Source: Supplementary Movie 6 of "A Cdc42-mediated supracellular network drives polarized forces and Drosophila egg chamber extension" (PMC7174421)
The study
The authors image the basal side of the follicle cells, the single-layered epithelium around the germline cyst of the Drosophila egg chamber, and use genetics, light-controlled proteins and laser cuts to test what the small GTPase Cdc42 does for the actomyosin there.

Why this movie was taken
It is the F-actin test of a light-controlled tool. The follicle cell expresses mCherry-tagged PA-Cdc42DN, a dominant-negative Cdc42 joined to a LOV2 domain and designed to inhibit Cdc42 under blue light. The greyscale signal is UtrABD-GFP, which reports F-actin. Dissected live egg chamber, late stage 9 to stage 10A; confocal plane about 1 µm inside the basal surface. The photoactivated region covers the full field; in the general protocol, 458 nm scans alternate with imaging throughout. The exact start of illumination in the movie is not marked. Printed clock 00:00 to 29:00 (min:s), 59 frames, so about 30 s apart. Scale bar 5 µm.

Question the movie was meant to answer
Does basal F-actin, in amount or distribution, change during blue-light illumination of a PA-Cdc42DN cell, and if so when and where?

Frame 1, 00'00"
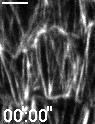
The basal cortex of these follicle cells is a contractile actomyosin sheet lying against the basement membrane. From other work, its parallel actin bundles resemble stress fibres, anchor to matrix through integrin adhesions, and run around the egg chamber's circumference. Rho1 and ROCK drive pulses of myosin over several minutes, and the resulting tension restrains the chamber's girth so that it elongates. Cdc42 could act here by promoting actin assembly or by organising filaments and their connections to the cell edge. Dominant-negative Cdc42 typically sequesters its activating exchange factors, so blue light should reduce Cdc42 signalling; the experiment asks whether F-actin then changes.

At the start, the network is intact: UtrABD-GFP labels roughly parallel bundles spanning the central cell's long axis, with similar bundles in its neighbours. The central cell also has a nearly continuous F-actin rim, strongest along its arched end and at a corner of the opposite end. Several bundles brighten where they meet cell edges, probably at adhesion sites, while the interior between them is sparse and finely fibrous. Amounts already differ between bundles, so later changes must be judged against this baseline. UtrABD-GFP reports filaments, not tension or Cdc42 activity, and one frame cannot show whether inhibition has begun.

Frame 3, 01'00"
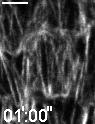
The basal network keeps its architecture through the first minute, while F-actin signal falls fastest at its densest accumulations. The central cell's arched rim is still a compact band at 30 s. By 1 min it has become weaker and more diffuse, with fine mesh spreading beneath it; its brightest flank has lost about a third of its signal. The rim at the opposite end persists, as does the bright bundle end anchored there, and the long bundles keep their positions and orientation, so the contractile scaffold has not collapsed.

The loss is not unique to this cell. The whole field, neighbours included, dims by about 12% in the first 30 s and hardly further by 1 min, which bleaching could explain, or a response shared by all the lit cells. The arch loses more than that. Cortical filaments can turn over within tens of seconds, so reduced Cdc42-dependent assembly could thin the rim this fast, but ordinary turnover, a myosin pulse or a small focal shift could too. This is therefore only a possible early response; sustained loss would strengthen the case for Cdc42 inhibition.

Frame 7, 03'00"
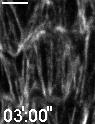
The cell redistributes its cortical F-actin while the whole network dims. Along the arched end, diffuse mesh gives way to compact bands by 2.5 min, and at 3 min these flank a gap near the apex. The opposite rim goes the other way: the thick band of 1 min thins unevenly, flares in a patch at 2.5 min, and is only a faint haze at 3 min. The bundle end beside it also dims, yet the long bundles keep their position and direction.

The arch's recovery is only partial: its brightest flank falls to about 60% of its starting signal by 2 min and regains about 70%. That is no more than the field as a whole, which stands at about 73%, so the recovery does not rule out a lasting loss. The cell's interior, at about 64%, is beginning to lag behind the field.

Rim filaments probably turn over quickly, while crosslinked, adhesion-anchored bundles last longer. Locally reduced Cdc42-dependent assembly could explain the fading rim, but so could ordinary remodelling or a slight tilt of the focal plane, and actin at the shared arch may belong partly to the neighbour. Bleaching could account for much of the shared dimming, so a response specific to this cell is not yet evident.

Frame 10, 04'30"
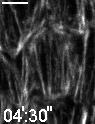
The cell partly rebuilds F-actin at one end while thinning it at the other, so its rim is still being remodelled without collapse. At the end opposite the arch, the haze persists at 3.5 min, then condenses into a thin continuous line by 4 min and a brighter, patchier band at 4.5 min. This rim regains about two thirds of its starting signal, level with the field as a whole, so filaments are still assembling there, though not back to the original density.

The arch loosens meanwhile and loses about a third of its flank signal. One flank separates into two roughly parallel strands by 3.5 min. The inner strand, probably the central cell's own cortex, becomes faint and frayed, while the outer one, perhaps the neighbour's, stays bright near the corner. The compact apical patch also spreads into mesh. Reduced Cdc42-dependent assembly could weaken the inner strand, but normal turnover or a slight tilt of the focal plane could produce the same opposing changes.

The long bundles keep their spacing and direction, so their anchorage probably still holds. The interior nevertheless dims to about 56% of its starting signal while the field stands at 68%, an early hint that the bundled middle is losing more than the shared decline.

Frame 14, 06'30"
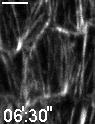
The cell sharpens its F-actin rim while the fibres between begin to fade. The arch stays loose through 5 min. Near the straight side's corner, patches gather at 5.5 min and join into a band by 6 min, suggesting real local reassembly or bundling of filaments. By 6.5 min that side has a dense segment near the apex, the other flank a thin continuous strand, and the opposite rim a sharp line with bright bundle ends. Only the straight side exceeds its starting signal; the opposite rim is near 70%, level with the field, and the other flank about half.

This last step is the most abrupt change so far and also sharpens neighbouring edges, so a focal shift probably contributes; a contractile pulse compacting the cortex is possible, but myosin is not visible.

The slanted long bundle and the finer interior fibres dim as the rim sharpens, though the slanted bundle's course persists. A focal shift could exaggerate that step. However, the interior was already dimming faster than the field before it, standing at about half its starting signal at 6 min, so part of the loss is probably real. The inner strand's return weakens the idea that its fraying reflected lasting Cdc42 inhibition.

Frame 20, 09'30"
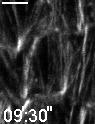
The cell is emptying its interior of F-actin while a compact bundle holds along one lateral edge. The slanted and middle fibres fade: the interior falls from about half to about a third of its starting signal, against a field near 62%. The lateral bundle draws into a continuous line by 8 min without dimming, so filaments there are probably being gathered rather than greatly added to. Other long bundles and the bright corner anchorage persist, and a neighbour's bundle end beside the lower corner brightens strongly by 9 min, so bleaching alone cannot explain the pattern.

The arch also changes unevenly. On its straight side the rim gathers into a bright node with a strand toward the apex at 7 min, fades by 8 min, returns briefly as a weak arc at 8.5 min, then breaks into puncta. The pointed apex gives way to a rounded inner strand by 9 min.

The last step to 9.5 min is abrupt: that strand thickens to meet the lateral bundle and the opposite rim blurs at once, so a small focal change probably contributes there. The interior's loss was under way before it. Reduced Cdc42-dependent assembly could explain a bundle loss in the middle first, but it must last to be convincing.

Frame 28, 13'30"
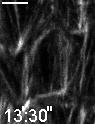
The cell loosens its thick lateral bundle while keeping a peripheral F-actin frame, and its interior stays depleted. The bundle, compact at 9.5 min, dims somewhat by 11 min and resolves into thinner parallel strands by 12 to 13 min. The neighbour's bundle end beside it stays bright, so bleaching or defocus alone is unlikely. Filaments are probably unbundling or turning over as tension relaxes; reduced Cdc42-dependent organisation could contribute, but myosin is not visible.

The rim does not decline in parallel. The opposite end blurs again at 11 to 11.5 min, then compacts into a continuous band by 13 min. The arch extends a strand to the apex by 13 min, which frays slightly afterwards. F-actin also regathers on the straight side near its corner, so the earlier loss there was not lasting, at least near that corner.

Fine interior bundles grow sparser and the bright corner anchorage dims, though long bundles persist along the other lateral edge. The interior is now near a quarter of its starting signal while the field is near half. This extends a loss that began in the first minutes, with little of the recovery that the rim keeps showing, so the bundles and the rim are behaving differently.

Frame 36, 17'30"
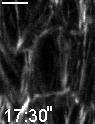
The cell keeps losing F-actin from its interior while its rim keeps being rebuilt. The fine fibres crossing the middle fade further and do not return by 17.5 min, leaving the interior below a fifth of its starting signal. The lateral edge that had kept its long bundles also weakens: its upper part frays and dims, leaving a brighter segment near the lower corner, where F-actin gathers at 15.5 to 16 min before spreading again.

The opposite edge keeps several parallel strands, its inner one transiently brighter around 15 to 16 min. The lower rim nearly fades at 16 min, then re-forms as a thin line, and the arch spans the apex by 17 min.

The interior loses about a quarter of its remaining signal in these four minutes while the field loses less than a tenth, so general bleaching is unlikely to explain the loss. Reduced Cdc42 activity may be limiting bundle assembly or crosslinking, while rim filaments still turn over. In other follicle cells basal F-actin normally oscillates (PMC5399299); a low phase of that cycle now looks less likely, because the middle has shown no rebound since the first minutes. The slight dimming at some neighbouring edges keeps focus in play.

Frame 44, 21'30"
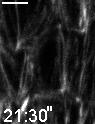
The cell's interior stays nearly empty of bundles, and F-actin now also leaves both end rims while a thin strand forms along one lateral edge. The arch runs as a smooth curve into the opposite lateral bundle at 19 min, weakens by 19.5 min and is only a haze by 21.5 min. The opposite rim stays compact to 20 min, fades sharply at 20.5 min, then returns as a diffuse band by 21 min.

The lateral edge that frayed earlier draws its strands into a continuous line from apex to lower corner, so its filaments can still bundle, although its signal falls slightly over the interval. The other lateral bundle opens into thinner, separate strands and spreads wider.

The change at 19.5 min is abrupt across the field, so a small focal change may have hastened the arch's apparent fading. The arch and the opposite rim stay weak in the following frames, however, while a neighbour's bright bundle end persists and the new strand is sharp. The interior neither recovers across that step nor falls much further relative to the field, so its loss has reached a low plateau. Lower Cdc42 activity may be limiting replacement of interior filaments. The rims have recovered before, so their fading is still inconclusive.

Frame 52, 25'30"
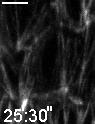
The cell now loosens bundles along both lateral edges while its interior stays almost empty of long bundles, a low plateau that has held since about 19 min. The strand that ran from apex to corner at 21.5 min does not hold: by 23 to 24 min its upper part separates into two thin lines, then dims, leaving F-actin concentrated at the lower corner. The opposite bundle's strands blur and splay into a fan there, beside the neighbour's still-bright bundle end. Both lateral bundles lose roughly a quarter to a third of their signal in these four minutes, against less than a tenth for the field, so loss has spread from the middle to the edges.

The end rims still turn over. The arch condenses near the apex at 23 min and then loosens; the opposite rim sharpens into a thin line at 24 min and blurs again by 25.5 min. The opposite rim's fading at 21.5 min was therefore not lasting, but the arch's brief condensation does not restore it, and it remains near a quarter of its starting signal.

Reduced Cdc42 activity could be limiting bundle assembly or crosslinking while rim filaments still form. However, a bright neighbouring bundle near the arch is also far dimmer than in the first half, so shared remodelling, focus or some bleaching may contribute, especially if neighbours carry the tool.

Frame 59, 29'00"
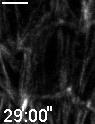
The cell still assembles F-actin at its borders, but its long interior bundles do not return by the end of the movie. The arch draws into a thin, continuous strand by 26 to 27 min and weakens again by 29 min. On the opposite rim, a bright punctum appears at 26.5 min and disappears by 28 min, then a thin line forms beside the corner. The lateral bundles stay thin and loosely splayed.

A bright F-actin focus forms at the border about 1 µm beyond the lateral bundle's foot, while the foot itself stays in place. Filaments have probably regathered along the border there. The bundle does not move outward, so this gives no good evidence that the basal surface widens.

Overall, F-actin declines from the middle within the first ten minutes and stays low; the lateral bundles thin later. At 29 min the interior holds about a tenth of its starting signal, the arch under a fifth, and the opposite rim about a third, which matches the whole field. Reduced Cdc42-dependent bundle assembly or crosslinking fits the uneven part of this loss. The field-wide decline, however, leaves bleaching, shared inhibition and normal remodelling as possible contributors.

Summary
Follicle cells carry contractile actin bundles across their basal surface. In other work, these anchor to matrix through integrins and, with pulsing myosin, restrain the egg chamber's girth. Cdc42 inhibition there shortens intercellular filopodia, misaligns stress fibres and lowers tension (PMC7961075).

At 00:00 the central cell has a strong F-actin rim and several long interior bundles. The whole field dims steadily, to about half by 13:30 and 31% by 29:00. The interior falls further: 56% of its starting signal at 04:30, 33% at 09:30, 18% at 17:30 and about 11% at 29:00. Most of its loss relative to the field occurs before about 10 min, and it levels off near 19 min.

Lateral bundles hold until about 17 min, while one splits into strands from 12 to 13 min, and then thin. The rim dissolves and re-forms repeatedly. The arch loses most of its signal, whereas the opposite rim ends about level with the field. Remaining bundles keep roughly the cell's long axis, so misalignment is not evident here.

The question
Yes for this cell, with the cause unproven. Basal F-actin falls in amount and shifts in distribution: the middle empties progressively from about 3 min and does not rebound, while border F-actin persists longer. In the light-insensitive companion movie (Supplementary Movie 7), the cell's middle instead falls and rebounds within the first 8 min, keeps fibres, and shows no comparable steady loss. This supports reduced Cdc42-dependent bundle assembly or maintenance.

Limits remain. Illumination onset is unmarked, neighbours also dim, and bleaching may explain much of the shared decline, although one neighbouring bundle end stays bright. Abrupt steps at 06:30, 09:30 and 19:30 probably include focal changes. The companion movie jumps near the last two times and drifts, so it is an imperfect intensity control; it is also a single cell. Without a membrane marker, which lateral bundles mark this cell's borders is uncertain.

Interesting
1. The middle loses F-actin before the edges. Central bundles may depend more on Cdc42 or turn over faster than edge-linked ones. Moderate confidence in the order, low in the mechanism. Test: measure recovery after bleaching in middle, edge and bundle ends, with paxillin or talin marking adhesions.

2. One lateral bundle becomes compact (08:00 to 09:30) while the interior empties, without a clear rise in signal. Filaments may move sideways and merge, or edge filaments may simply survive. Low confidence, because part of the signal may be the neighbour's and the last step may be focal. Test: track photoconverted actin and image myosin, with mosaic labelling to separate the cells.

3. Neighbouring bundle ends diverge: one beside the lower corner stays bright to 29:00, while one near the arch falls to about a third after 13 min. Neighbours may differ in tool level, adhesion or pulse phase. Low confidence, because focus could contribute. Test: map mCherry per cell and compare bundle loss in neighbours with and without the tool.

